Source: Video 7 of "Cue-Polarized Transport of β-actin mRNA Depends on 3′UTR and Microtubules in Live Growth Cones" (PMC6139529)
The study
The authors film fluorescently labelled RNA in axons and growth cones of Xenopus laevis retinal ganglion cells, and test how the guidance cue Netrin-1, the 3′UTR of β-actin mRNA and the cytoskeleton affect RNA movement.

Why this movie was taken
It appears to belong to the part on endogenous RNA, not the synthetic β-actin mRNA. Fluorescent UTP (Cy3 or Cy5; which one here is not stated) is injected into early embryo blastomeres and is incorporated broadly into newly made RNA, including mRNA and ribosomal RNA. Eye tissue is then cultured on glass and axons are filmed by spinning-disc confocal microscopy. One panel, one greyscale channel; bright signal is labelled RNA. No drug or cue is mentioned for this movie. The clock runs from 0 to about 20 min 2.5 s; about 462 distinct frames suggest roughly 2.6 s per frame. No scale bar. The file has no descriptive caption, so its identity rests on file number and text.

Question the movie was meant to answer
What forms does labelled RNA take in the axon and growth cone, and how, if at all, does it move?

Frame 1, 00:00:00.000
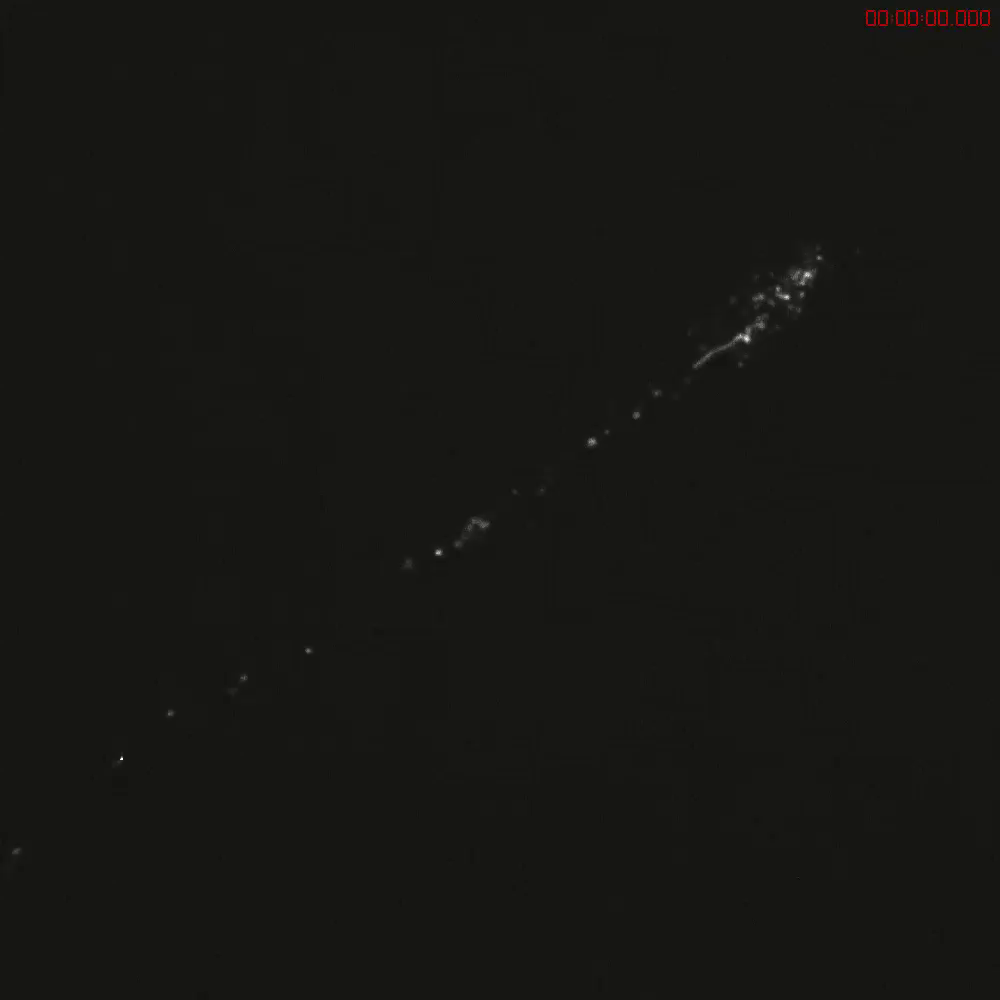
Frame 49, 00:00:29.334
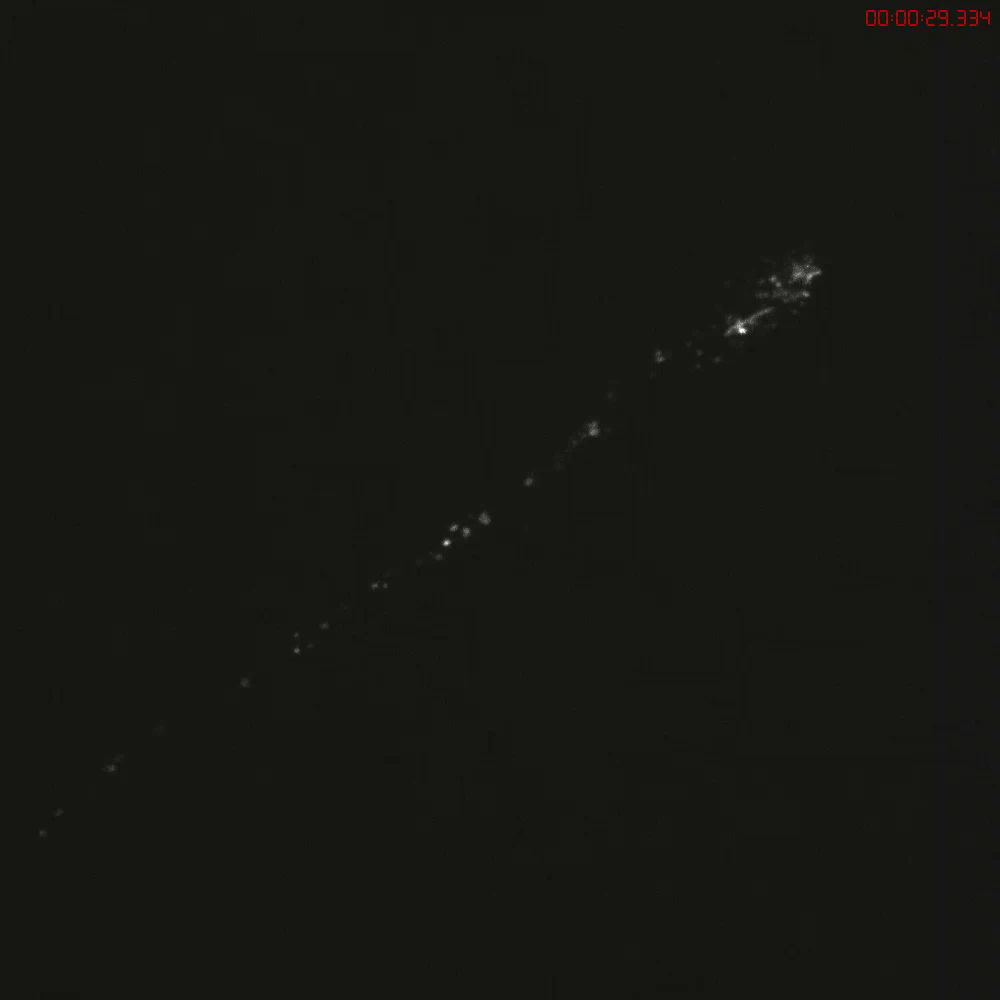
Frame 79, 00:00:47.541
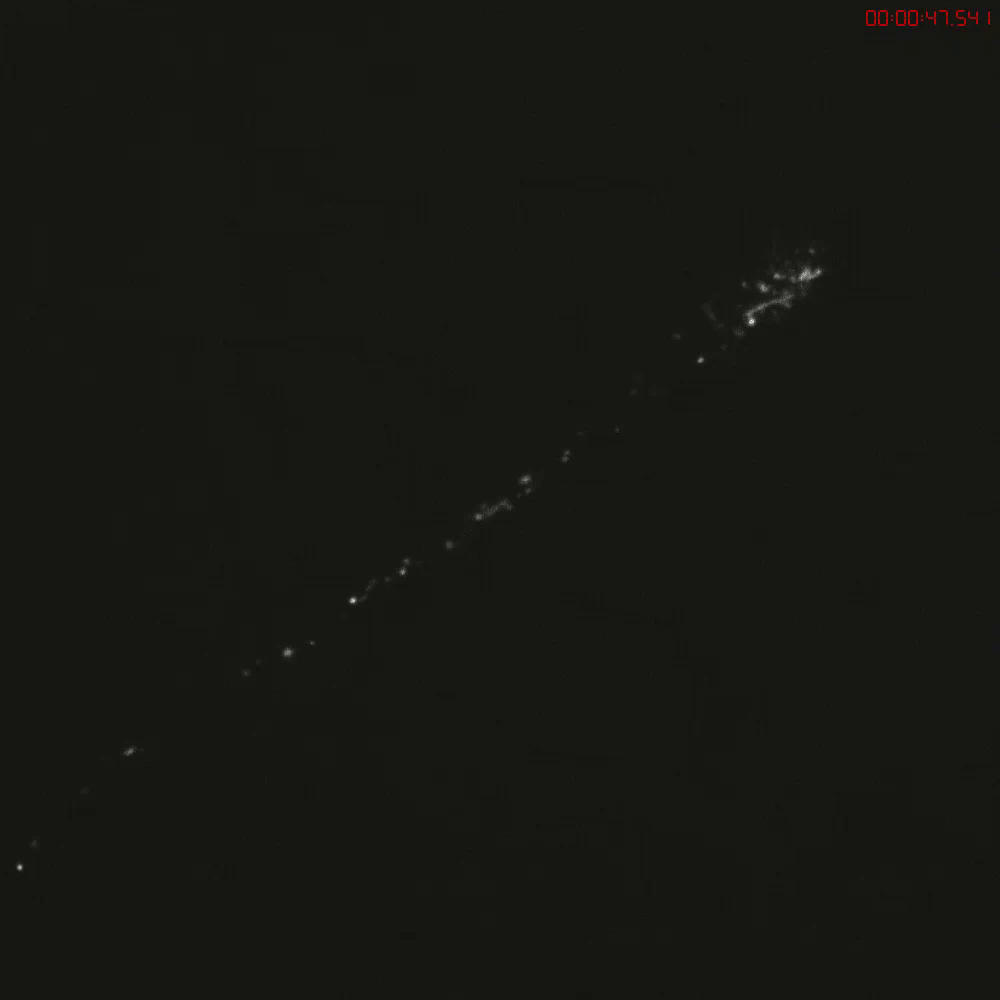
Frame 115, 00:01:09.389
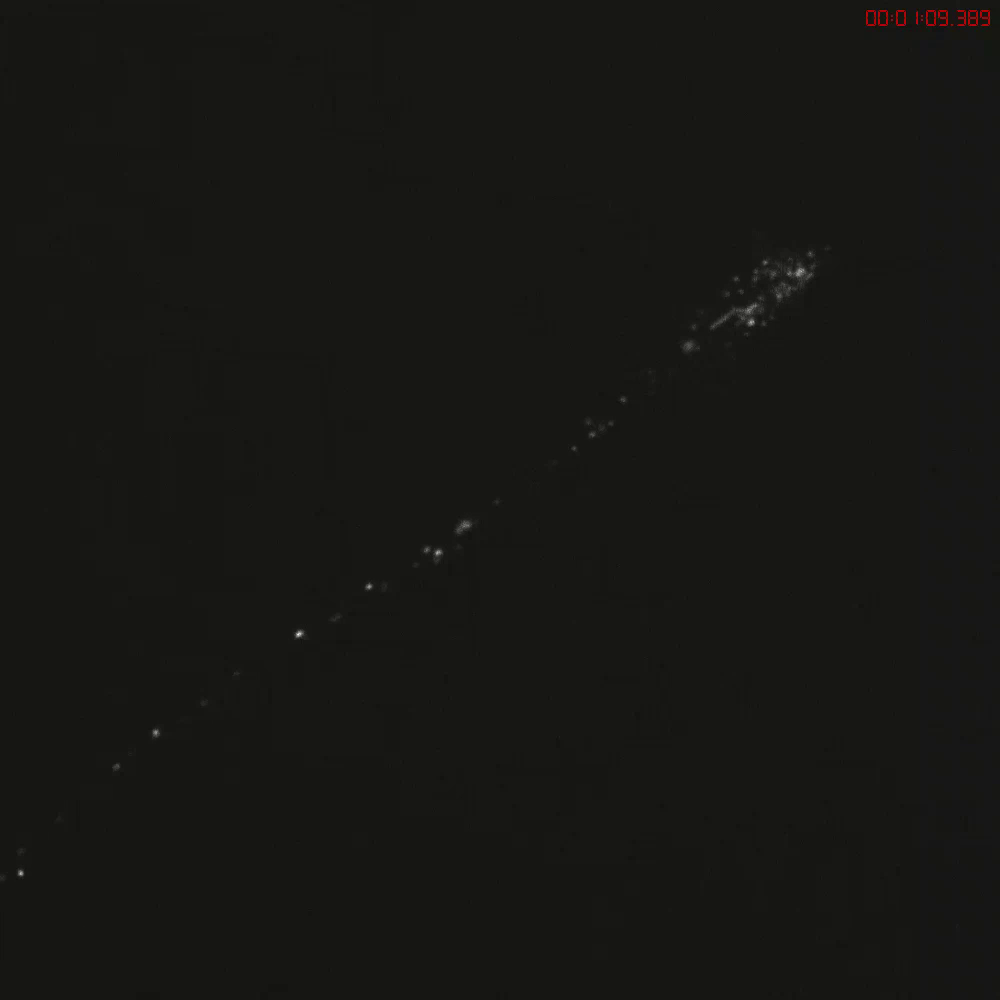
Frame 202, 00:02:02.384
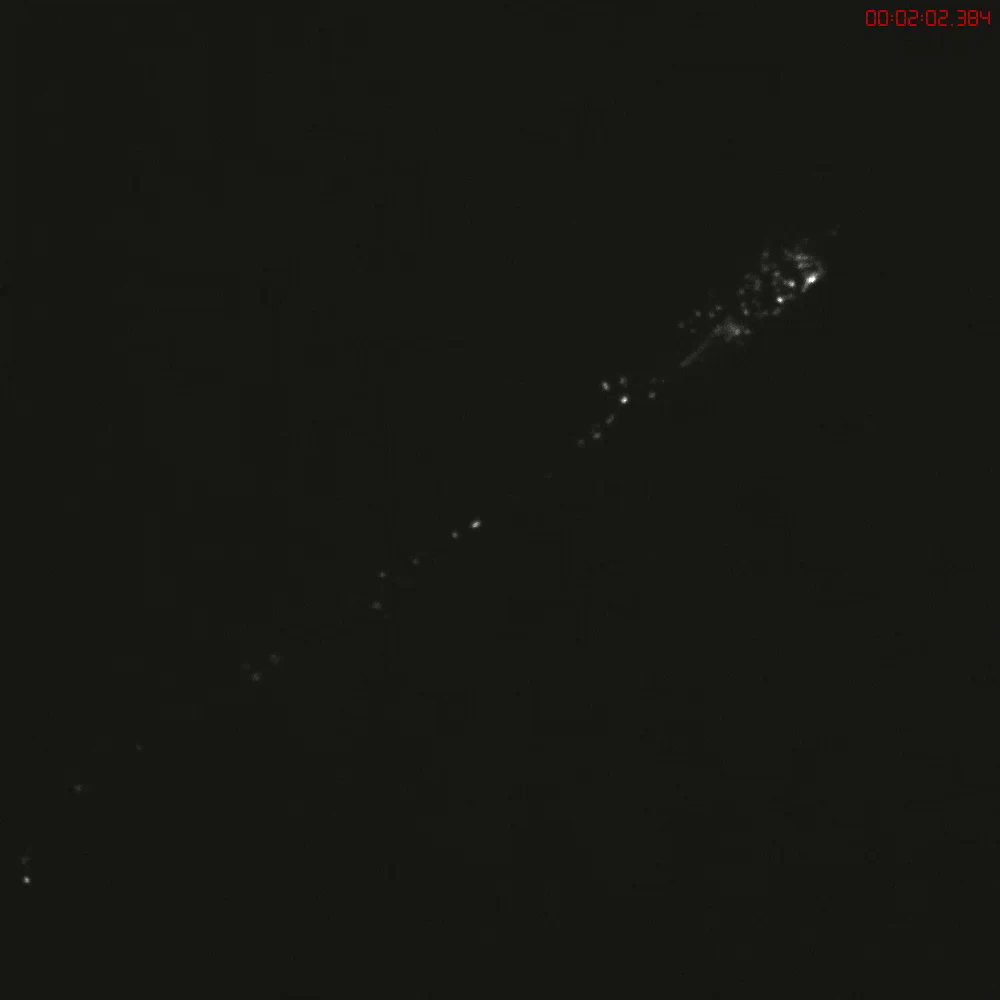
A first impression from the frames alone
A rare class of long, flexible, mobile RNA-labelled threads, of unresolved identity. Seen: one or two continuous threads at a time, among many puncta, slide both ways, bend, straighten and run most of the visible shaft without breaking up (1 min 2 s to 1 min 9 s; 6 min 26 s to 7 min 6 s; 12 min 33 s to 14 min 50 s; 16 min 24 s to 16 min 53 s). The background does not explain such a form. Inference: RNA on or in a tubular organelle. An elongated endosome or ER fragment is possible. A mitochondrion is reported as distinct from labelled-UTP structures in these axons (PMC5563073), but its shape and movement would fit; mitochondrial transcripts that took up labelled UTP, or free dye in the organelle, could mark a minority of mitochondria without marking most of them.

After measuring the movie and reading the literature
Moving RNA threads are the paper's "RNA worms"
Besides round dots, labelled RNA in this frog retinal axon forms a few long bendable threads that glide both ways; they are real, but the source paper already names, measures and tests them as "RNA worms".

An axon filmed with pan-RNA label is mostly a string of moving dots. The first reader saw a second form: long, bending threads. They are there, in this one axon. One lies in the neck and bends, others run along the shaft, and one drifts slowly back from the neck.

What cannot be settled comes first. No RNase, free-dye or endosome-marker test was made on a worm. And elongated shapes in single frames are nearly as common in the synthetic beta-actin movie, where a resting dot becomes a streak when it moves, so a snapshot proves little.

Two of three followed shaft threads pass a stricter test. The slow one was linked for 59 detections over about two minutes, median length 79 px, roughly 5.6 um on a scale inferred from the paper's figure; the longest chain in the beta-actin movie was 9. The anterograde one at 16-17 minutes kept 39-50 px while its step ranged from 6 to 58 px, and it remained a bending thread when it nearly stopped. A smeared granule would shorten to a dot. The third, fast and retrograde, also kept its length, but that length is close to its step and it was not caught pausing, so it stays ambiguous.

The finding is not new. The paper calls these "RNA worms", cites this very movie, and gives 1-3 um/s, 3-10 um, flexibility and bidirectional motion. Its Figure 7A,B carries clock times matching the run seen here. Figure 8 and Video 8 show one in the living tectum, bending, then condensing and splitting. By eye, elongated RNA also appears in Videos 9-11.

On identity, the reader was partly right. A mitochondrion or ER fragment is contradicted by two-colour imaging, on few examples. An elongated endosome remains open: the LysoTracker test captured no worms, and related work places RNA granules and ribosomal proteins on Rab5 and Rab7 endosomes in these axons. The authors suggest rRNA accumulations or trains of ribosomes, also untested. I lean only slightly to a tubular membrane; this is inference. RNase after fixation would be hard, because the signal does not survive fixation.

What is left is a caution: when counting worms, require that they persist or keep their length at a pause. The result scores low because the paper already reports, plots and partly tests it.

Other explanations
Membraneless RNA or ribosome train, about 0.35. For: the authors' suggestion, since worms are seen only with pan-RNA label, and condensation and fission into round granules in vivo, one case. Against: no rRNA or ribosomal-protein test on worms.

Mitochondrion, about 0.05. For: shape. Against: no MitoTracker overlap in Fig 7C,D and Fig S3, worms pass and brush mitochondria, and move at 1-3 versus <=1 um/s. A depolarised minority unlabelled by MitoTracker is not strictly excluded.

ER fragment, about 0.05. Against: in the one example, a worm moves out of the ER-Tracker-positive centre and bends alone (Fig 7E, Fig S4B, Video 11 frames 4-8). It overlaps ER signal at the start and end of that series.

Free dye in an organelle, about 0.1. Against: incorporation was reported as exclusively into RNA. For: no RNase or free-dye test on worms; the signal does not survive fixation.

Remaining about 0.05: something else. Aligned puncta or motion blur contribute to single-frame streaks but cannot give threads 1 and 2; open for thread 3.

Lysosome: little LysoTracker overlap of granules, with no worms captured in that test.

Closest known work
PMC6139529 (source; passages, figures and supplement opened): the same objects, from this same movie. Nothing about the threads' existence, shape, speed or length is left as new.

PMC6333918 (opened by passages): Cy3-RNA granules and ribosomal proteins associate with Rab5/Rab7 endosomes in the same axons; the words searched returned no elongated RNA structure, so it supports a carrier but not the thread form.

PMC5563073 (opened by passages): Cy5-UTP and mito-GFP label distinct structures; UTP reported as incorporated exclusively into RNA; motile granules dock on mitochondria. Granules, not threads, in the passages read.

PMC6890474 and PMC11156585 (abstracts only): RNA granules hitchhike on lysosomes or lysosome-related vesicles.

PMC11338522 (abstract only): axonal ER tubules contact ribosomes.

No later paper identifying the worms appeared in the searches.

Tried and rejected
Single-frame elongation as proof: rejected, since the beta-actin movie gives a similar rate, and short chains are also similar (12 against 9). Spliced or jumping frames as cause: one near-duplicate and no jump above twice the median difference in the decoded frames, though the clock has gaps. Motion blur: rejected for threads 1 and 2, not for thread 3. A first control script returned no output and was redone in checks. Mitochondrion and ER: contradicted by the paper's two-colour data.

